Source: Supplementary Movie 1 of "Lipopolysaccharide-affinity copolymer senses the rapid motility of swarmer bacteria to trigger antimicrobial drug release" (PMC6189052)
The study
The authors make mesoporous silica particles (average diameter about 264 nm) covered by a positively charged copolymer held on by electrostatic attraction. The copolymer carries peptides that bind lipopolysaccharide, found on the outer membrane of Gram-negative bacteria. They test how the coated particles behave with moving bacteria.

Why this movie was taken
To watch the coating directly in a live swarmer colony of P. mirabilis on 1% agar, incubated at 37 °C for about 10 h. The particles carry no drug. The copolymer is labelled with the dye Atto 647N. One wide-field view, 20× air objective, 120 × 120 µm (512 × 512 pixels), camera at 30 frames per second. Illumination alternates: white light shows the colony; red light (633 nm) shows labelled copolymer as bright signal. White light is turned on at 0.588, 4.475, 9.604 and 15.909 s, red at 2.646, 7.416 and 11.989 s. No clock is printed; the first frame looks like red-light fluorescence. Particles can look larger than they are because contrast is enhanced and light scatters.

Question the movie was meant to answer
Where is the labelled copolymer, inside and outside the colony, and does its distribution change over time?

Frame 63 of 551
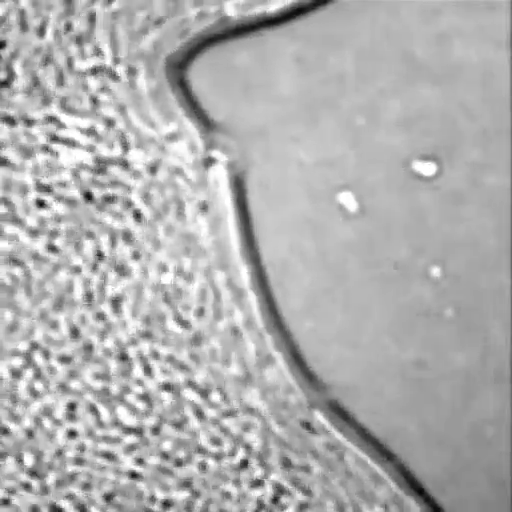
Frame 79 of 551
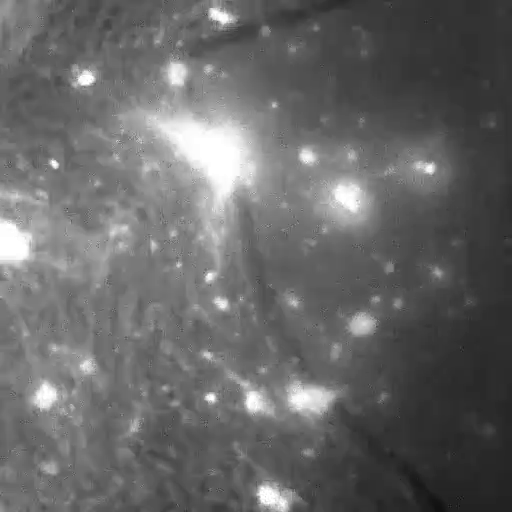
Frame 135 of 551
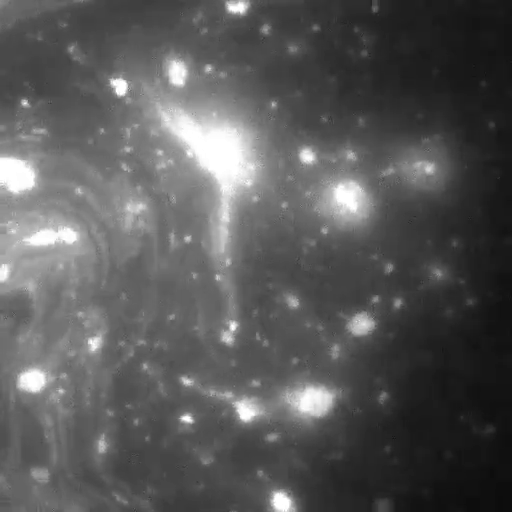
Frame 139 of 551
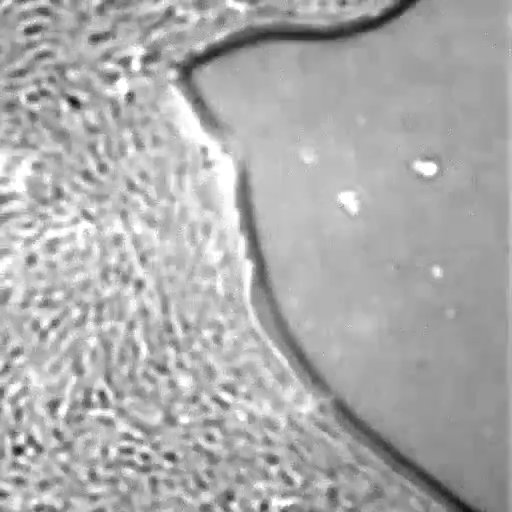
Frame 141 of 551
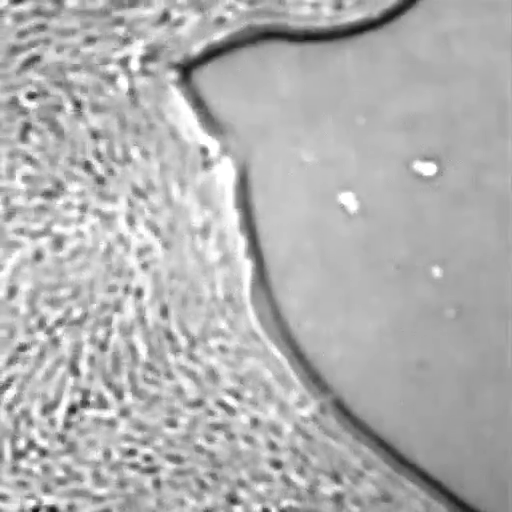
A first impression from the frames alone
Two inward film corners form at fluorescent deposits that have almost no white-light body. Seen: in red light a cluster lies just inside the rounded bay. The film advances until the bay's tip becomes a sharp corner within about 1-2 µm of that cluster, around frame 63. The corner is still sharp at frame 158 and has rounded and moved on by frame 173. At the end, a second sharp kink (frames 519-551) forms within about 1-2 µm of the strongly fluorescent, nearly invisible deposit mapped in frames 361-485, and then barely moves. The notes call this kink 'perhaps pinned' but do not match it to that deposit. Inference: thin copolymer residue or sparse particles hold the film edge, which sharpens, stalls and then slips. The slow start and later 7-8 µm/s rounding in Note 9 could be a depinning event. The coating material would then shape how the swarm wets agar, apart from any LPS effect.

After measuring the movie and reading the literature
Swarm edge kinks at two glowing specks
In one movie of a bacterial swarm spreading over agar dotted with coated silica particles, the wet edge formed a lasting corner at two of seven bright fluorescent specks it crossed in white light, so the specks may briefly hold the edge, but this was not tested.

First, what is missing or went against the idea. No bare-silica or polymer-only control exists, and the frames viewed from the other two movies show no swarm edge. Dwell time near deposits was no longer than at random swept points. Curvature reached the 95th percentile at 5 of 44 tested peaks, where about 2 are expected. Of four corner-like features, two had no bright deposit: a blunt 118° corner and a shallow kink sliding at about 7 µm/s.

A swarm moves inside a thin liquid film whose edge must wet fresh agar. The first reader proposed that two sharp inward corners of that edge form at fluorescent deposits that hold the film. The edge met seven bright deposits in white light; lasting corners formed at two, a brief bend at one.

The early deposit (A) already interrupts the margin at frames 19-32. The bay sharpens around it from about 136° to 93° by frame 143, while its tip creeps at 1-2 µm/s and ends 2.3-2.9 µm past it, beyond the claimed 1-2 µm. From about frame 165 the corner rounds off and moves at 7-9 µm/s. A's red signal was steady until frame 133 and had largely left that place by frame 229. Dislodging fits, but the moment is hidden by white light.

The late deposit (B) is cleaner, and the only one shown to be nearly invisible in white light. The edge is smooth until contact, then a kink and dark spot arise at the deposit and stay within about 1.3 µm. The lower limb swings by 38° about a point 2 µm from B. 'Barely moves' is too strong: the vertex creeps at about 2.3 µm/s and is not slower than the limb above it. Cross-colour registration is good to about 0.6 µm.

Both corners join a fairly straight segment ending on a large visible body, so geometry set by those bodies is a serious rival, about 35%. I commit to leaky holding at these two deposits at about 55%. A holding force is inferred; that copolymer residue supplies it is untested, about 8%.

Fig. 6c shows corner A and its dot without comment; the text read does not discuss wetting. The nearest paper opened shows pinning of growing colony fronts by rough agar; another shows kinks from obstacles in phage fronts. I found no report for single particles at a swarm film edge in a limited search. What remains new is the setting, in two candidate events.

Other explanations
(1) Geometry and strong bodies: a limb held at a visible body meets a fast limb in an inward corner, and the deposit match is chance. For: straight segments end on visible bodies at (218,148) and (433,168); 2 of 4 corner-like features lack a bright deposit; dwell shows no deposit effect. Against: B's kink appears on the deposit at contact; peaks >=40 put 1.7% of the agar ahead within 1.2 µm and 6.1% within 2.5 µm, peaks >=20 3.7% and 13.3%, though post hoc. About 35%.
(2) Thin copolymer residue alters wetting, with no solid body. For: B has almost no white-light contrast. Against: a few 264 nm particles could also be invisible at 20x; no control. About 8%, inside the main reading.
(3) The particle speeds wetting by meniscus suction. For: dark spot at B on contact; B moves faster than the limb above it. Against: a local pull should bulge outward, and the corner points inward. About 5%.
(4) Artefact (registration, compression, lamp switching). Against: sub-pixel registration within each colour and continuous growth of the kink in single frames. About 5%.

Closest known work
Nearest opened: PMC6513619 (passages). Bacterial colonies on rough agar show local pinning of the expansion front. Same: surface heterogeneity slows stretches of the front. Differs: growing colonies on troughs and rises of about 10 µm, not a swarm film at single specks within seconds. Left as new: only the setting, 2 candidate events at single micrometre specks in a P. mirabilis swarm film.
PMC4690605 (opened, passages): single obstacles leave a slowly healing kink in a phage T7 front. Differs: millimetre scale, no liquid film edge, kink forms downstream.
PMC4616241 (opened, abstract passage): water surface tension forms a barrier at B. subtilis colony edges that can be breached locally. Differs: no particles.
PMC4613199 (opened, passages): submicron beads in a B. subtilis swarm including its edge. Differs: flow tracers; no held corners in the passages read.
PMC6491038 (not opened, abstract): capillarity-dominated thin-film theory of swarm spreading.
PMC5658432 and PMC6289994 (not opened, abstracts): evaporating drops with particles or a coffee ring, as background.

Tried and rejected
Dwell test: no excess near deposits (against). Curvature test: 5 of 44 peaks at or above the 95th percentile, weak. Hinge fit for A's upper limb: fitted points far from A, so no hinge claimed there (against). A first margin trace failed at late frames and was rebuilt. Two local-radius measures were unreliable: one followed colony-side contours, the other picked points off the vertex and gave small radii for the sliding kink too; so greater sharpness at deposits than elsewhere is not established by radius. Not run: full randomisation of deposit positions. Not testable here: residue versus particle, LPS dependence, and the unseen 'Note 9'. Red intervals hide the margin at about f80-136, so A's sharpening is not followed throughout.

